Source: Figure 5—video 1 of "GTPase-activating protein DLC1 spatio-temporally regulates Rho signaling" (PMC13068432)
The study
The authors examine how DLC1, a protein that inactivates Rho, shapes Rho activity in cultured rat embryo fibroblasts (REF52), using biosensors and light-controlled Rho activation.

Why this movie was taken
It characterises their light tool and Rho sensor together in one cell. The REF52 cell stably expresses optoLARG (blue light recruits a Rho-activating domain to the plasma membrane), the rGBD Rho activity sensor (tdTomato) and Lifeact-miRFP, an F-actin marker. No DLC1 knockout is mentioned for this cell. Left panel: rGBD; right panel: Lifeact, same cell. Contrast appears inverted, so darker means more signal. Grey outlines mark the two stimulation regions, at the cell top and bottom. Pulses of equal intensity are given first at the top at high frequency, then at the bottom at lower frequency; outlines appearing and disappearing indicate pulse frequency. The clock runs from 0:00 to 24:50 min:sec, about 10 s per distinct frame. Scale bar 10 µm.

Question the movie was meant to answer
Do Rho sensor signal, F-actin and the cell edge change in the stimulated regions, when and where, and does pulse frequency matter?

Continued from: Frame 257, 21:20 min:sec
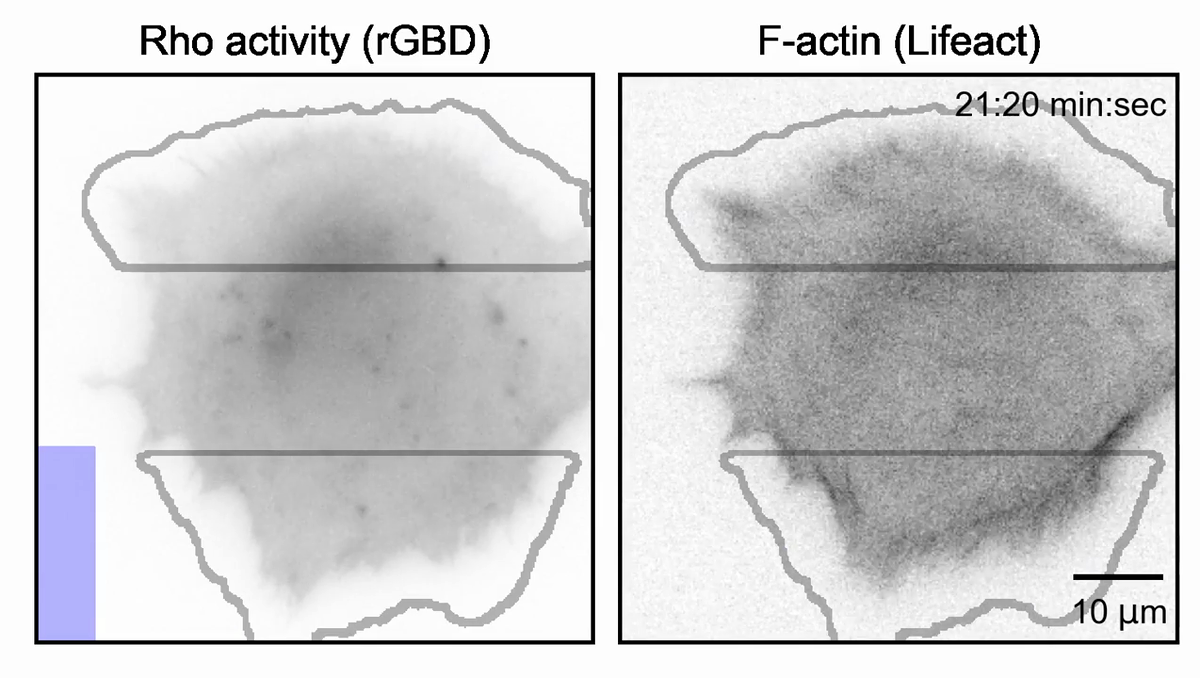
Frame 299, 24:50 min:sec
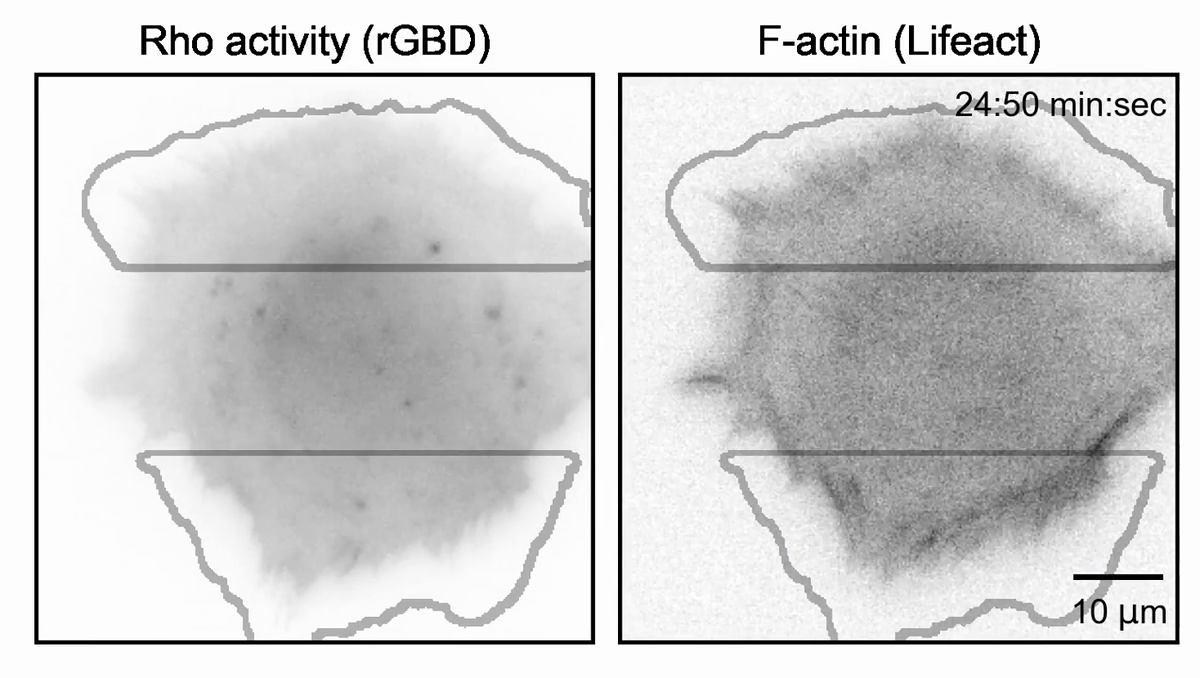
The fibroblast continues to recover at its upper end, while its lower end holds modest tension. F-actin forms a broader, more continuous rim along the upper margin, which has now regained roughly 60% of its lost area. Faint cytoplasm has spread a few micrometres along the unstimulated left flank, around a spike now richer in actin. Lower contractility probably permits this spreading, perhaps with Rac-driven assembly. The upper-left actin focus has dispersed, so any adhesion there was short-lived.

At the lower end, the broad actin band has sharpened into bundles along the concave edge, meeting the persistent right-flank bundle, with only about another micrometre of retraction at the tip. The last pulse came at 23:40, 70 s ago. rGBD there is even but about 15% above its resting level, while the upper centre sits about a third below its own, so the sensor balance along the cell has inverted. Some raised Rho-GTP may persist, though thicker cytoplasm in the narrowed end could look the same; existing bundles and anchorage may also hold the tension.

Overall, frequent pulses accompanied strong, partly reversed contraction and sparse pulses a weaker response. This fits Rho accumulating when inputs outpace GAP inactivation, but region and stimulation order also differed, so one cell cannot isolate the frequency effect.

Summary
Light-recruited LARG domain loads Rho with GTP at the membrane, and GAPs such as DLC1 switch it off. Active Rho probably drives formin-based actin assembly and ROCK–myosin pulling, neither imaged here. Upper pulses ran every 20 s from 3:20 to 10:00. rGBD began to rise there within about 20 s, climbed smoothly to about 50% above rest and levelled off near 9 minutes, while the lower cell lost over 40% of its signal; whole-cell signal barely changed, so sensor was redistributed rather than bleached. F-actin condensed into a dense arc and the edge withdrew until about 12:00–12:20, leaving retraction fibres. The upper end then relaxed, regaining roughly 60% of its lost area by 24:50. Lower pulses came every 90 s from 10:10 to 23:40. The lower end, which had spread slightly during upper stimulation, bundled actin along its margins and drew in by several micrometres, most at its tip. The left-flank bundle, already weakening before any light, never regained its form, so recovery built a different architecture.

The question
Largely answered for where and when, only partly for frequency. At the upper end the sensor responds first, F-actin and edge follow over the next minutes, and all three reverse, in overlapping stages. The lower end responds more weakly: rGBD ends 10–17% above rest, actin bundles at the margins, and the edge retracts modestly from about 13:00 on. With 20 s spacing rGBD shows no dip between pulses; with 90 s spacing it climbs in steps after individual pulses, most clearly up to 17:40, and levels off between them. This fits Rho-GTP accumulating when inputs outpace GAPs. Frequency is not isolated, because total light dose (21 upper against 10 lower pulses), region shape, stimulation order and prior remodelling also differ. Thick cytoplasm and a shared sensor pool blur the rGBD reading, especially at 10–14 minutes, when sensor released from the top refills the lower end. DLC1's contribution is untested.

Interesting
1. Upper-edge retraction outlasted the last upper pulse by about 2 minutes and turned when central rGBD had lost about half its excess. Slow Rho decay may sustain pulling, and assembled actomyosin may add to it. The delay is fairly certain, its cause is not. In NIH 3T3 fibroblasts, actomyosin flow reverses as soon as GEF recruitment stops [PMC5477492], so the lag here deserves a test: image myosin and a membrane-normalised Rho sensor after light-off, with acute ROCK inhibition.

2. Each sparse lower pulse was followed by a rise in lower rGBD and a matching fall at the upper end, but the lower rise shrank from about 13% after 13:10 to almost nothing after 20:40. Sensor exhaustion at the top, saturation or adaptation of the lower response could each explain this. Confidence is high for the rhythm, low for the cause. Test: repeat with the sparse region stimulated first, alongside a membrane marker.

3. The upper edge re-spread through the retraction-fibre zone. Fibres and old adhesions may guide recovery, though general spreading would cross the same ground. Confidence is low. Test: follow adhesions and Rac activity, and sever selected fibres before recovery.

